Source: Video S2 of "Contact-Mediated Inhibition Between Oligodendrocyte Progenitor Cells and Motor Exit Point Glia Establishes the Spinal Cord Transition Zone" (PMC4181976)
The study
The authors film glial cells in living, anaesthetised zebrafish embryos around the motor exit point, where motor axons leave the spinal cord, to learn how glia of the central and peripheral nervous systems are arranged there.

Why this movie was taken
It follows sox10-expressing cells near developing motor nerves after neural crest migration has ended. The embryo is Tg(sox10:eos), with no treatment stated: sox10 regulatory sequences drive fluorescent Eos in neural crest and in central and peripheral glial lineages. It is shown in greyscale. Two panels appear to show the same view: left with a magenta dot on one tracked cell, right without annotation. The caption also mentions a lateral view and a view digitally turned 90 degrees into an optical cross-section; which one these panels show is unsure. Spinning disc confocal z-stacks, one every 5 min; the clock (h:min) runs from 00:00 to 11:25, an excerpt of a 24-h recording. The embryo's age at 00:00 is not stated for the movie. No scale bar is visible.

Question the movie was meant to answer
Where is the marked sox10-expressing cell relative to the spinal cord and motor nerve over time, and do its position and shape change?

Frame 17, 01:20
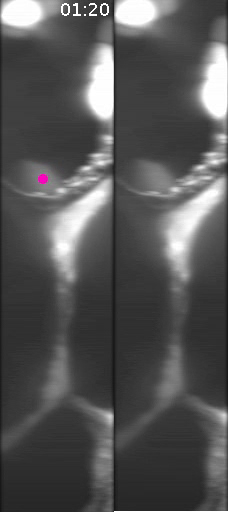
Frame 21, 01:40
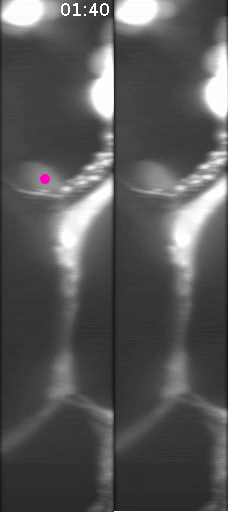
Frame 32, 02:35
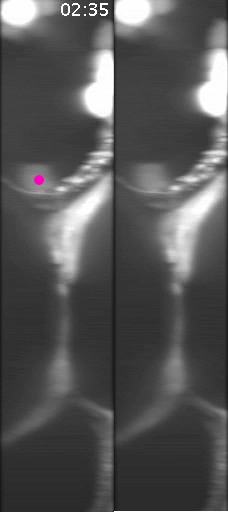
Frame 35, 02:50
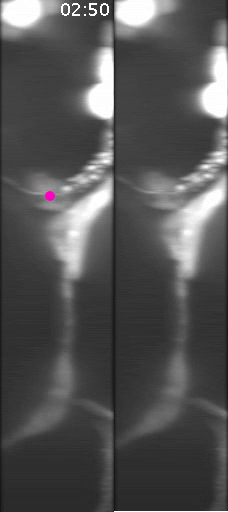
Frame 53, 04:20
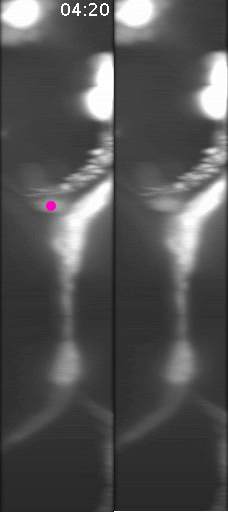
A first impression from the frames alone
The exiting cell slips partly back into the cord before it commits. Seen: the inner dome loses signal as a lens outside gains it (about 02:45-03:00). The dome then refills and the lens weakens (to about 03:30), and a neck spans the edge as the inner part empties for good (03:35-04:20). Established: central glia leave the cord through motor exit points (PMC7886336), so the exit itself is expected. Inference: the return suggests a reversible commitment step. The nucleus may fail at a tight gap on the first attempt, or the outer process may lose its anchorage. Cytoplasm shuttling ahead of a nucleus that crosses only once would look the same.

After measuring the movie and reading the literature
Exiting glial cell swells back before finally leaving
In two of four filmed exits, the part of a glial cell still inside the zebrafish spinal cord shrank, swelled back (for up to half an hour in one cell, for a single frame in the other) and then emptied as the cell left.

Glia that ensheath the zebrafish motor root begin life inside the spinal cord and squeeze out where motor axons leave. The paper presents this as a one-way passage. The first reader proposed that the tracked cell slips partly back before committing.

What cannot be tested comes first. There is no original stack, so volumes and cell identity in Video S2 are unknown, and no nuclear or boundary marker, so the proposed failed nuclear passage is untested. One test went against the idea: signal inside plus outside is not conserved in S2.

The dip and refill are nevertheless there. In S2 the dome inside the cord loses more than half of its net signal between 02:35 and 03:00, regains it by 03:30, and loses most of it again within ten minutes. Its upper edge drops 11 rows, returns 8, then drops for good. These changes greatly exceed frame-to-frame noise and survive three alignments. The lens outside does not fade steadily meanwhile: it falls once, when the whole specimen jumps, then stays nearly level. The bead row, a nerve bulge and the background partly co-vary with the dome, and a second faint cell lies at the same place. Movement or overlap could therefore contribute.

The stronger evidence is one cell in Video S5, another embryo and reporter, with a lateral view. In frame 61 its inner part broadens from 291 to 502 pixels while the outer part shrinks from 352 to 175; both reverse in the next frame, while nearby cord structures stay still. The rotated panel agrees and the change is plain by eye. Within about 30 minutes most of the cell is outside. It is a single frame, ten minutes by the clock.

Neither of two exits in Video S4 showed a body return by eye, although a process was extended and withdrawn. The count is 2 of 4 exits.

My conclusion is that in some exits the inner part of a half-emerged cell re-expands in the cord before the final emptying (about 50% for both cells). Cytoplasm moving around a nucleus that crosses once, or rounding for division, would look similar.

Fig 2 uses this same recording but samples every 50 minutes, stepping over the dip and rebound. The nearest later paper, PMC7886336, reports glia stalled when foxd3 or matrix proteases are blocked; I found no report of return in normal exit, in a short search. This is a lead. Reanalysing the original stacks, then filming nuclear and membrane reporters each minute across many exits, would settle it.

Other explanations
1. Specimen movement or changing depth in S2 (about 25% as the main cause). For: jumps at f32 and f37; total not conserved; beads, nerve bulge and background co-vary with the dome. Against: the refill f38-43 is gradual while landmarks are fairly steady; background changes about 8% while net dome signal more than doubles. It would not explain S5, where landmarks are still.

2. Two overlapping cells in the rotated S2 view (about 15%). For: a faint round cell stands in the same place once the tracked cell has left (f44-71; also in Fig 2 at 01:40-02:30). Against: the neck at f44-45 ties the bright dome to the lens; the lateral S5 view shows one continuous cell. Untestable without the stack.

3. Rounding for cell division (about 15%). For: a rounder, brighter dome for about 30 min in S2; two lobes after the S5 rebound (f63-65); these cells are reported to divide. Against: division is described after exit, and the inner S2 lobe empties instead of persisting as a daughter. No DNA marker, so untested.

4. Cytoplasm shuttling while the nucleus crosses once. This is a form of the main reading, fits all the data as well as a nuclear retry, and is preferred as the more cautious form.

5. Smooth one-way passage in every exit. Against: S5 frames 60-62. For: S4, 2 of 2 exits by eye.

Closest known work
Nearest opened: PMC7886336 (passages opened). Same: MEP glia delaminate and exit; without foxd3, or with MMPs inhibited, they stall in the cord or at its edge, which suggests a barrier. Different: the passages read describe stalling, not partial exit with return in untreated animals. LEFT AS NEW: transient re-expansion inside the cord during a normal exit, 2 of 4 exits.

PMC4181976 (source; passages and figures opened). Same: MEP glia pinch out. Different: described as one-way; the only retraction in the passages read is of OPC processes.

PMC6190867 (review, passages opened). Same cell and exit; again only OPC processes retract.

PMC10562931 (transition-zone review; abstract opening only, not opened). No return mentioned there.

PMC11338266 (cancer cell nuclei in confining channels; abstract only, not opened). Same general problem of moving a nucleus through a gap; different cell, in vitro.

PMC3401556 (neutrophil reverse migration in zebrafish; abstract only, not opened). Return movement in vivo, but of whole cells leaving a wound.

The literature check was five searches; back-and-forth motion in confined migration generally was not reviewed.

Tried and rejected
- Registration on the nerve and neural crest cell: those structures change shape, so five separate landmarks were used. A first landmark script failed on a library argument.
- Spliced or cropped frames as the cause of flat dome tops: row-step maps showed no fixed seam at the cell.
- A global brightness change as the full cause: remote background varies about 8%, too little, though it does co-vary.
- Estimating the width of the rotated slab in S5 by matching row profiles to the lateral view: inconclusive, so the overlap rival stays open.
- Reading dome plus lens as volume: rejected, because the sum is not conserved.
- A smaller S5 rise at frame 52 (inside signal 2318 to 3174; lateral area 374 to 444 px): not counted as a return, because the outside did not shrink by a matching amount.

